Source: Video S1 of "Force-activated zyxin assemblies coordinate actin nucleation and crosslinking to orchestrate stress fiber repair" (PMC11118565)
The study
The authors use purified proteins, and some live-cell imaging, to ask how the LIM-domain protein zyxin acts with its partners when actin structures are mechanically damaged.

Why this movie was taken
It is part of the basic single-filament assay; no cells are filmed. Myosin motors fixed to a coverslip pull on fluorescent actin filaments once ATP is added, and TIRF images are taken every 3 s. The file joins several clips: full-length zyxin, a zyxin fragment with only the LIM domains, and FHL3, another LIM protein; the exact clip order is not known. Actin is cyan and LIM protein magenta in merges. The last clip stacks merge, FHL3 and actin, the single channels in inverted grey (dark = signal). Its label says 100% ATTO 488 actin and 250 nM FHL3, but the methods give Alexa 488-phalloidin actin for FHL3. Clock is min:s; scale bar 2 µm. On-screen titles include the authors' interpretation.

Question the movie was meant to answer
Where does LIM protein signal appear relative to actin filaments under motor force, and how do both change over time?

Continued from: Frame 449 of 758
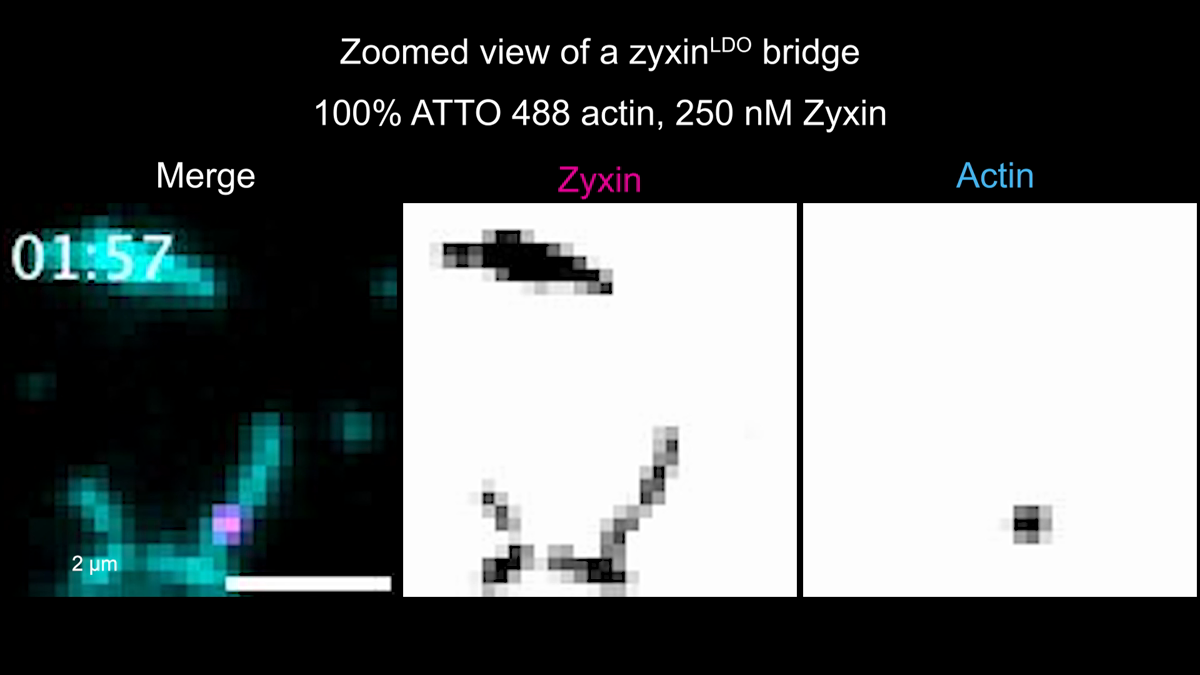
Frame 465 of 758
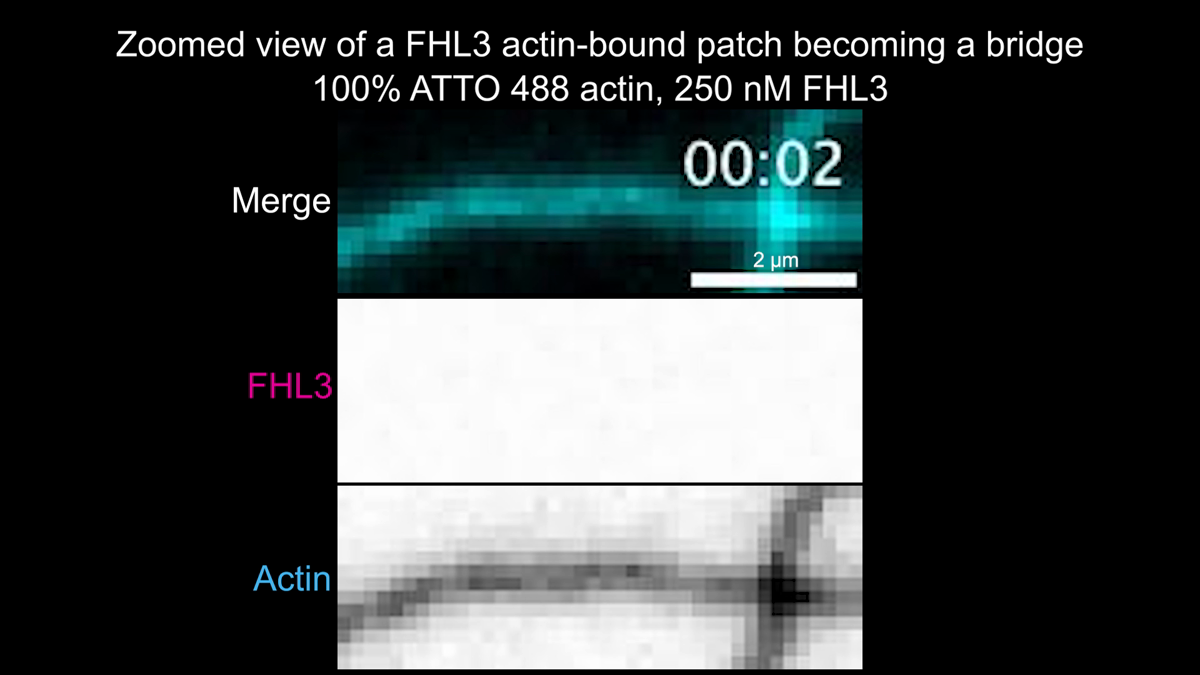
FHL3 has not detectably joined the actin at the start of this new clip. At 00:02 one gently arched filament or thin bundle runs unbroken across the field, more than 6 µm, and crosses a second one near its right side. FHL3 is absent along the arc and at the crossing, where the stronger actin signal is expected from simple overlap. Like zyxin, FHL3 therefore does not visibly coat all actin, although one frame cannot show whether the motors are pulling yet, and weak binding may be hidden.

FHL3 consists almost entirely of LIM domains, four and a half of them, so it tests whether bridging extends beyond zyxin. The title's "patch becoming a bridge" requires FHL3 to gather on continuous actin first, then stay attached to both ends as the actin parts. This intact arc is a good starting point for judging that order. If the actin carries phalloidin, as the methods say, its stabilised lattice could break differently from that in the zyxin clips.

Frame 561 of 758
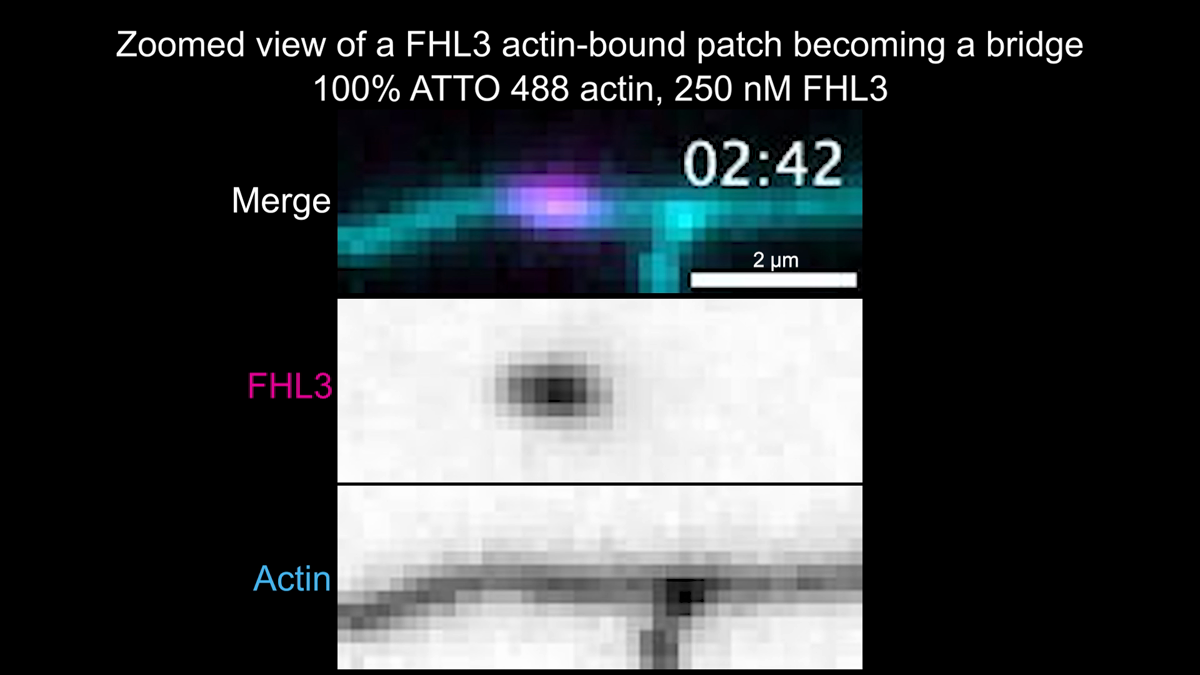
FHL3 now marks one site on continuous actin, the "patch" stage that must precede any bridge. It is first clear near the crest of the arched filament or bundle at 00:22, reaches full density by about 00:32 as a spot of about 1 µm, and then fluctuates without further growth through 02:42. Diffuse FHL3 signal also rises over the first half minute, so some of the delay may be protein reaching the actin. The actin beneath bends into a slight peak at 00:54 but never visibly parts, so FHL3 recruitment does not need a resolved break. Local strain or damage too small to resolve, perhaps one broken filament within a bundle, probably supplies the site.

Motors are active nearby. The crossing filament leaves by 01:22; another sweeps directly across the patch from 01:28 to 01:42 and loops beside the arc at 01:48; a third crosses the arc from above after 02:22 and is heading out below at 02:42. FHL3 follows none of them and stays on the arc, so it is firmly held there, and the loop shows that strong bending alone is not enough. The arc and patch hardly shift, perhaps because opposing motors hold the actin taut. A second FHL3 patch, from 00:18, stays with actin at upper right until that actin mostly leaves by 02:14.

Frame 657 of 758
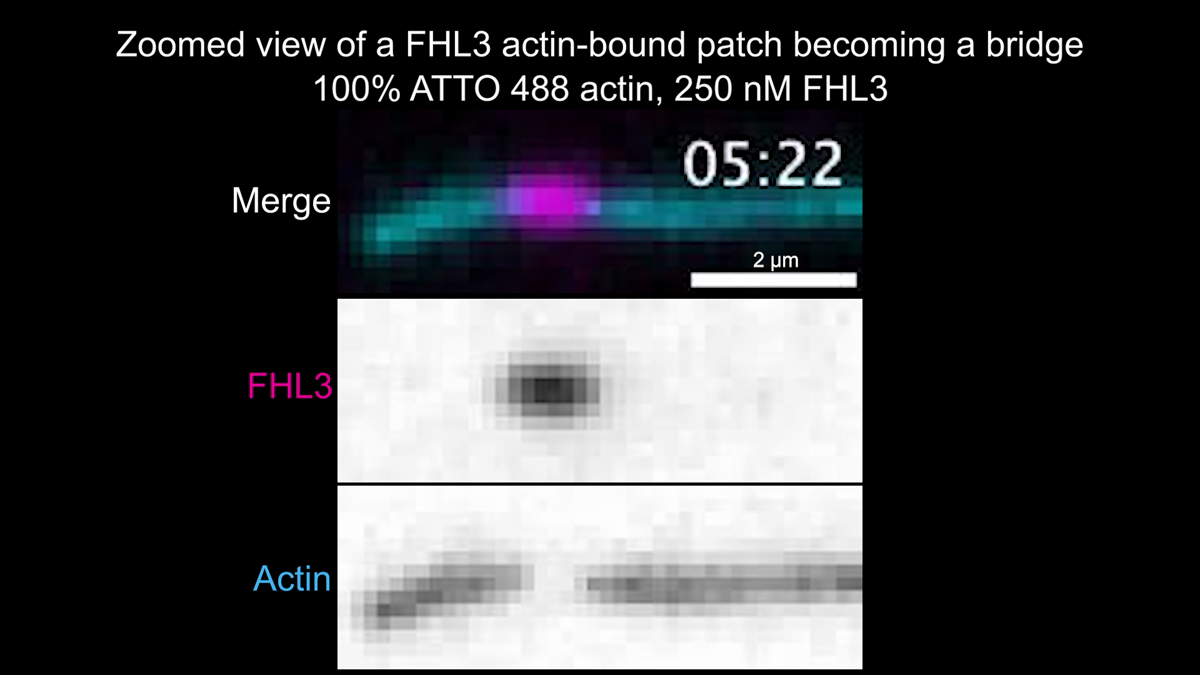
FHL3's patch has become a bridge: the actin parts directly beneath it, and FHL3 stays in place across the gap. Actin is continuous through 04:14, kinks and thins under the patch at 04:18, and is interrupted by 04:24, about 4 min after FHL3 first gathered there. The right-hand end folds up and then draws back to a dense knot by 04:28, as a taut filament might recoil after breaking. The patch barely changes in size or density, so the visible break recruits little extra FHL3. FHL3 probably marked a stretch that was already strained or partly damaged, although it could also have weakened the actin.

The arc also separates at its left by 04:28, where FHL3 is absent and another filament is gliding across it, leaving a fragment about 2 µm long with a free outer end. The crossing filament has left by about 04:45.

The gap stays near 0.7–0.8 µm through 05:22, and the fragments remain aligned with FHL3 overlapping both facing ends. That fits a tether, but motors could pin both pieces and undetected actin could persist. Only shared movement, or separation once FHL3 leaves, would test load-bearing.

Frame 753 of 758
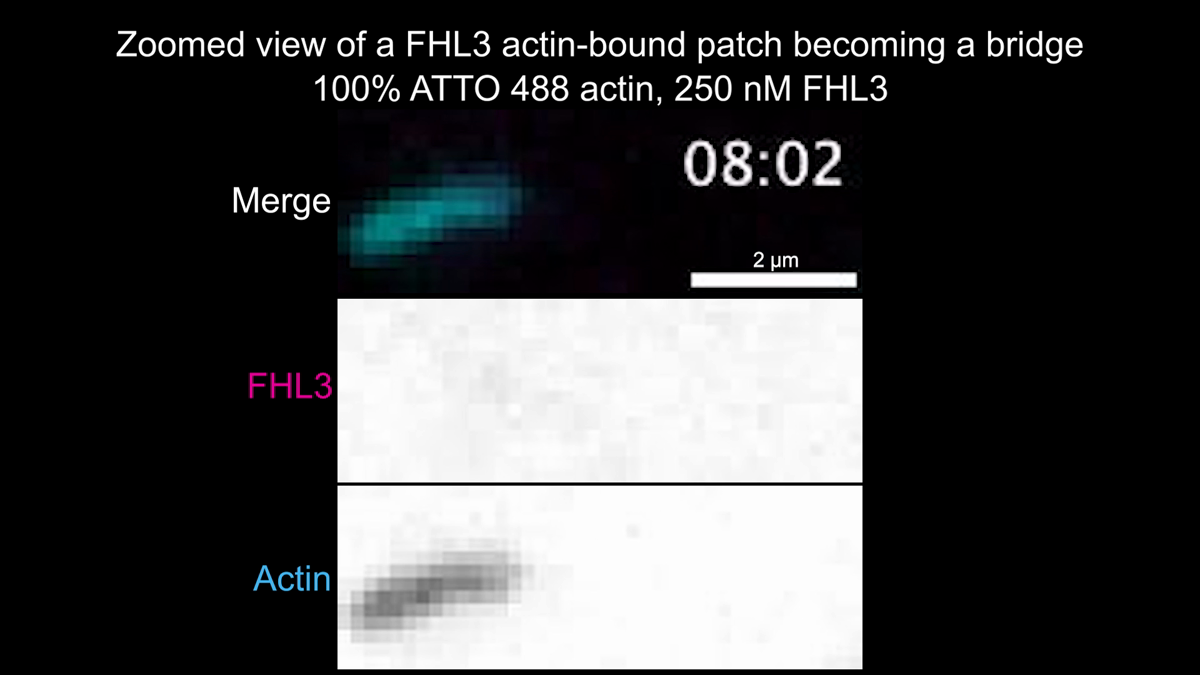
FHL3's bridge fails, and the two actin pieces it spanned then separate, as expected if it had been tethering them. The patch stays dense and the gap holds near 0.8 µm through 06:54, so the bridge has lasted about 2.5 min. At 06:52–06:54 another filament glides end-on into the gap, and by 06:58 FHL3 has vanished. The gap is still about 0.8 µm then, but reaches 1.1 µm at 07:02 and 1.5 µm at 07:08. Motors carry the right fragment away, bending it and clearing it from view by 07:48, while the left fragment barely shifts, probably held by balanced or stalled motors.

FHL3 thus goes just before the ends separate, and a fragment that had been still for over two minutes starts to move within seconds. That favours a tether holding against motor pull, although hidden actin could have broken at the same moment. The incoming filament may have knocked the patch loose, but the timing could be chance, and it carries no visible FHL3 away.

Such abrupt loss of a steady signal argues against gradual bleaching. Neither facing end keeps visible FHL3, so the patch probably detached as a unit rather than splitting. The order of patch, loss and separation resembles that of zyxin and its LIM fragment, suggesting a shared LIM-domain ability, though bridge force was never measured.

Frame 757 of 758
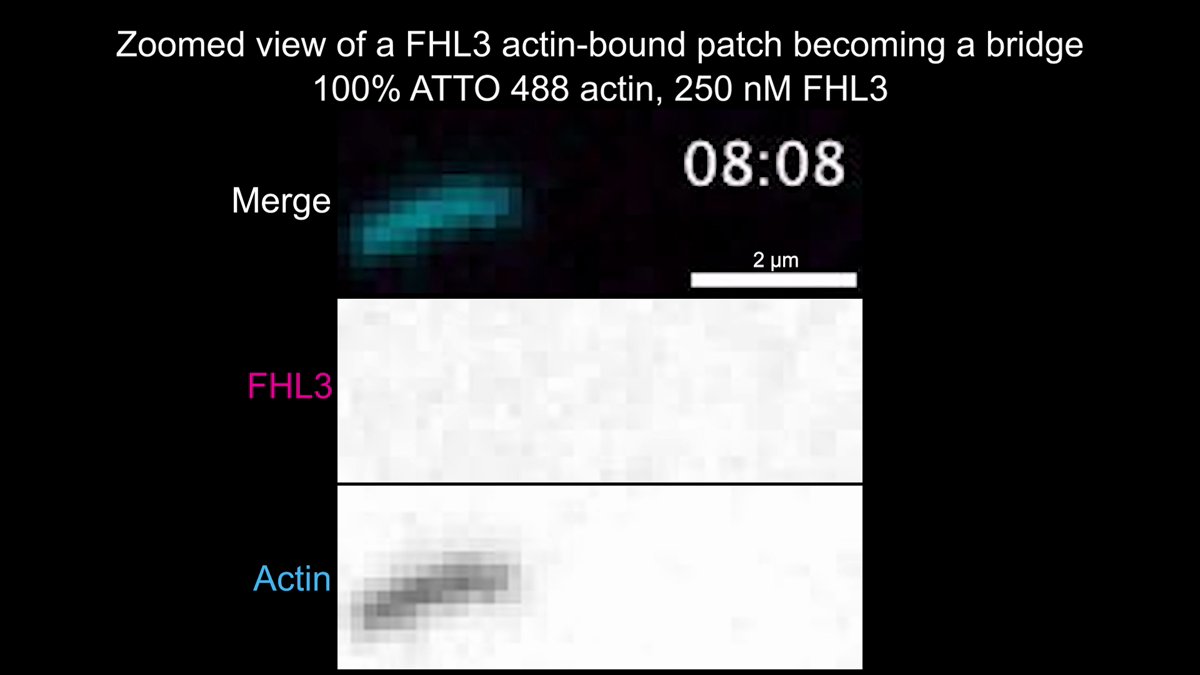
The surviving left fragment does not visibly change from 08:02 to 08:08. It stays about 2 µm long, holds its position and slight bend, and carries no detectable FHL3, even at the end that faced the gap. An actin end made by breakage is therefore not enough to recruit FHL3 again, at least within the minute or so since the bridge was lost. Probably the strained or damaged stretch that bound FHL3 left with the patch, or relaxed once the link failed. Six seconds is too short to tell whether the motors here have stalled or are balanced.

Across the clips, LIM protein occupies a few sites on motor-bound actin, not its whole length. In all three close-ups it appears before the visible break, by seconds for zyxin and by about 4 min for FHL3, and the pieces move apart once it is gone. Zyxin and FHL3 clearly span an actin gap; for the LIM fragment the gap stays unresolved until the patch is lost. This supports temporary tethering by LIM domains, but not repair: no broken actin is seen to become continuous again after bridging.

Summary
Surface-bound myosins use ATP to pull actin filaments against one another, and LIM proteins gather at a few sites on that actin. In the wide clip, actin is still and zyxin-free through 00:09. By 00:15 filaments move and break and the first zyxin patches appear; by 01:21 most long filaments have broken, and by 10:00 mainly short fragments remain, a few carrying zyxin.

Close-ups show what some patches do. The zyxin close-up magnifies part of the wide field: faint zyxin marks a bend at 00:45, actin parts there by 01:06, and zyxin spans the gap until 03:15. Zyxin is gone by 03:21, and the gap then opens more than ten times faster. The LIM-only fragment marks continuous actin from 00:03 and disappears between 01:27 and 01:33 as the ends separate. FHL3 gathers on an intact arc from 00:22, spans its break from 04:24 to 06:54, and is gone by 06:58; the gap widens from 07:02.

LIM domains therefore probably form temporary tethers at strained or damaged actin. Neither local tension nor bridge force was measured, and no bridged break became continuous again.

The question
The movie answers this partly. It clearly shows where LIM signal appears: at discrete sites along actin, at fragment ends, sometimes extending beyond visible actin, and across gaps, while most actin stays bare (frames 119, 263, 375).

The sequence is clearest for FHL3: patch on continuous actin (561), bridge (657), then bridge loss and separation (753), leaving a bare fragment (757). The LIM-only fragment also precedes its visible break (403–449), but a clear gap under its patch is not resolved. Full-length zyxin appears shortly before the break in the close-up and at a kink in the wide clip, but builds up mostly as actin fails.

Load-bearing is supported, because for zyxin and FHL3 fragments begin to separate, or separate much faster, within seconds of LIM loss. It is not established: thin actin could remain inside bridges, and these selected examples cannot show how often patches become bridges. In another movie of this paper, a no-ATP clip with less zyxin and added α-actinin, actin stays long for nearly 5 min. This fits motor-driven breakage here, but is not a matched control.

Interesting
1. FHL3 stays about 4 min on actin before the visible break and barely increases afterwards, whereas zyxin arrives only seconds before its break. FHL3 may mark early damage, reinforce it or weaken it. The order is clear for these single events, but its cause is not. Compare break times and sites across LIM protein concentrations, using higher-resolution imaging to detect partial breaks.

2. FHL3 is absent from a looped filament, from the arc's left-hand separation and from the fragment's end at 08:08, and does not transfer to a filament that sweeps across its patch. Strong bending or a broken end alone may therefore be insufficient. Confidence is moderate, because weak binding may be hidden. Test bent, severed and tensioned filaments separately under controlled force.

3. LIM patches are lost all at once: FHL3 leaves both facing ends within 4 s, just after another filament glides into the gap, and zyxin and its LIM fragment leave their gaps within 6 s. Patches may cohere as assemblies, or contain a hidden actin strand that snaps. Confidence is low, and the passing filament may be coincidence. Test with sensitive actin labelling, partial-patch photobleaching and faster imaging while an optical trap pulls a bridge.

